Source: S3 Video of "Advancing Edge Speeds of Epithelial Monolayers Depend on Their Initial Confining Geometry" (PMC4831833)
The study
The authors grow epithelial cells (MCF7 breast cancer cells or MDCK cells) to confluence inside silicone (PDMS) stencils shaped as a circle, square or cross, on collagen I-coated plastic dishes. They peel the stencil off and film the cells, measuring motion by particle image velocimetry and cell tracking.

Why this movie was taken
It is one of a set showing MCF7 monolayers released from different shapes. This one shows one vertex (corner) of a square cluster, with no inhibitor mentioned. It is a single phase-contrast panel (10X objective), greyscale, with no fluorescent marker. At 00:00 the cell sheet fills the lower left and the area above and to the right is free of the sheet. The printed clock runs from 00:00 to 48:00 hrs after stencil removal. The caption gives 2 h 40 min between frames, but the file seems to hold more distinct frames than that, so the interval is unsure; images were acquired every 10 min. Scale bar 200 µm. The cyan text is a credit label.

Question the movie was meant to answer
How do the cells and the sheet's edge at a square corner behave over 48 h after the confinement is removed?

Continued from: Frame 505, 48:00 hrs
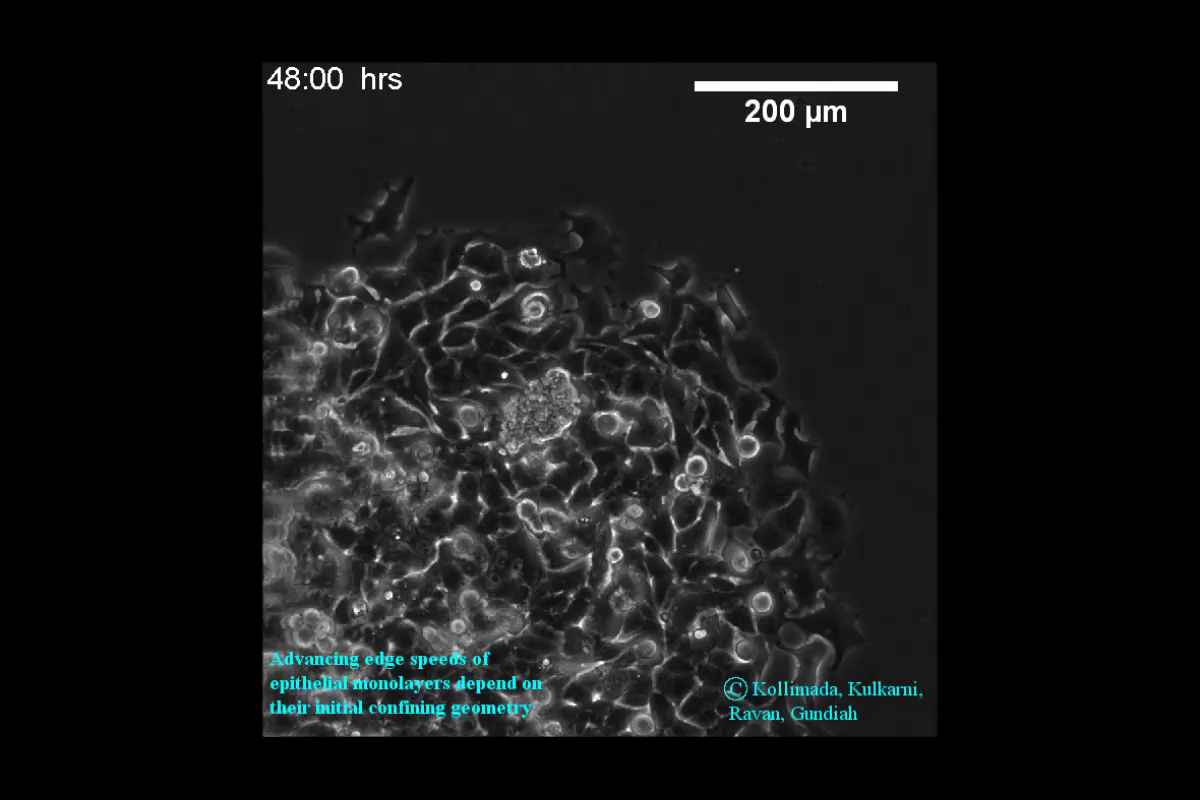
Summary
MCF7 cells, held together by junctions, spread as a sheet when stencil removal gives border cells free collagen. Those cells extend lamellae and probably pull on the rows behind. At 00:00 the packed sheet kept its mould's square corner. By 02:40 the interior had flattened and thin fringes had appeared. By 08:00 both the corner and a bulge along one side were spreading. Leadership then split: by 18:40 one border cell had left the bulge side, and by 21:20 a second had detached, while the corner moved as a joined lobe beside a deep notch. By 29:20 that notch had filled, leaving a rounded front. Later, protrusion shifted between neighbours, margins alternately filled and drew back (37:20–45:20), and the corner escapee rejoined. Elongated rows behind the front became polygonal by 37:20, fitting relaxed tension. At 48:00 the sheet remained largely continuous. Cell division was not clearly shown: images are 2 h 40 min apart, longer than a typical mitosis, and two round cells stayed round for at least 8 and 21 h. The most division-like figure, two half-round bodies face to face deep in the sheet at 26:40, had gone by 29:20 without traceable daughters. How much spreading came from new cells is unknown.

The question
This movie answers it partly. The corner does not lead: it rounds. Comparing 00:00 with 48:00, the bulge side advanced roughly 115–165 µm, the other flank about 180–220 µm, and the corner about 160 µm along its diagonal, less than the roughly 220–250 µm needed to keep it square. The corner therefore kept about the same outward pace as the sides, and equal outward speed everywhere is enough to round a square corner. In expanding MDCK sheets, one edge speed normal to the border describes growth, except that sharply curved parts move more slowly (PMC7498264). Border movement was uneven, with lamellae, notches and detached cells (18:40, 29:20, 40:00), while most cells stayed joined. Border tension could add to the rounding, but one corner, with no force or junction marker, cannot separate these or show that geometry sets speed.

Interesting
1. Escaped cells gained about 45–50 µm between 21:20 and 48:00 while the corner gained about 80 µm, and one was taken back by the sheet. Contact may sustain directed migration. Detachment is clear at 18:40; the mechanism is uncertain. Crescent-shaped cells also come off the straight arms of cross-shaped MCF7 sheets in this study, so a corner is not required. Labelled E-cadherin with traction microscopy could show whether junctions yield to pulling, and tracking could compare single with attached cells.

2. Motion faded with depth. By 16:00 a small round cell near the bulge had moved about 70 µm outward and the deeper granular clump about 20 µm; a round cell behind the corner moved only a few µm from 21:20 to 29:20. The clump, if the same object throughout, ended about 70 µm from its start, mostly moved between 13:20 and 34:40, first outward and then toward the flank. Deep tissue may therefore follow the border slowly. Confidence is moderate, because round cells and loose material could drift. Labelled nuclei at several depths would test this, with death dyes to identify the clump.

3. The notch beside the corner deepened until 21:20, then filled by 29:20. In other epithelia, concave edges favour contractile, purse string-like closure and convex edges favour lamellipodial crawling (PMC12527913). Here a lamella and flattened cells filled a concave notch, so crawling at least took part. A cable holding it earlier is a guess. Live actin and myosin imaging, with laser cuts at the notch, could test it.

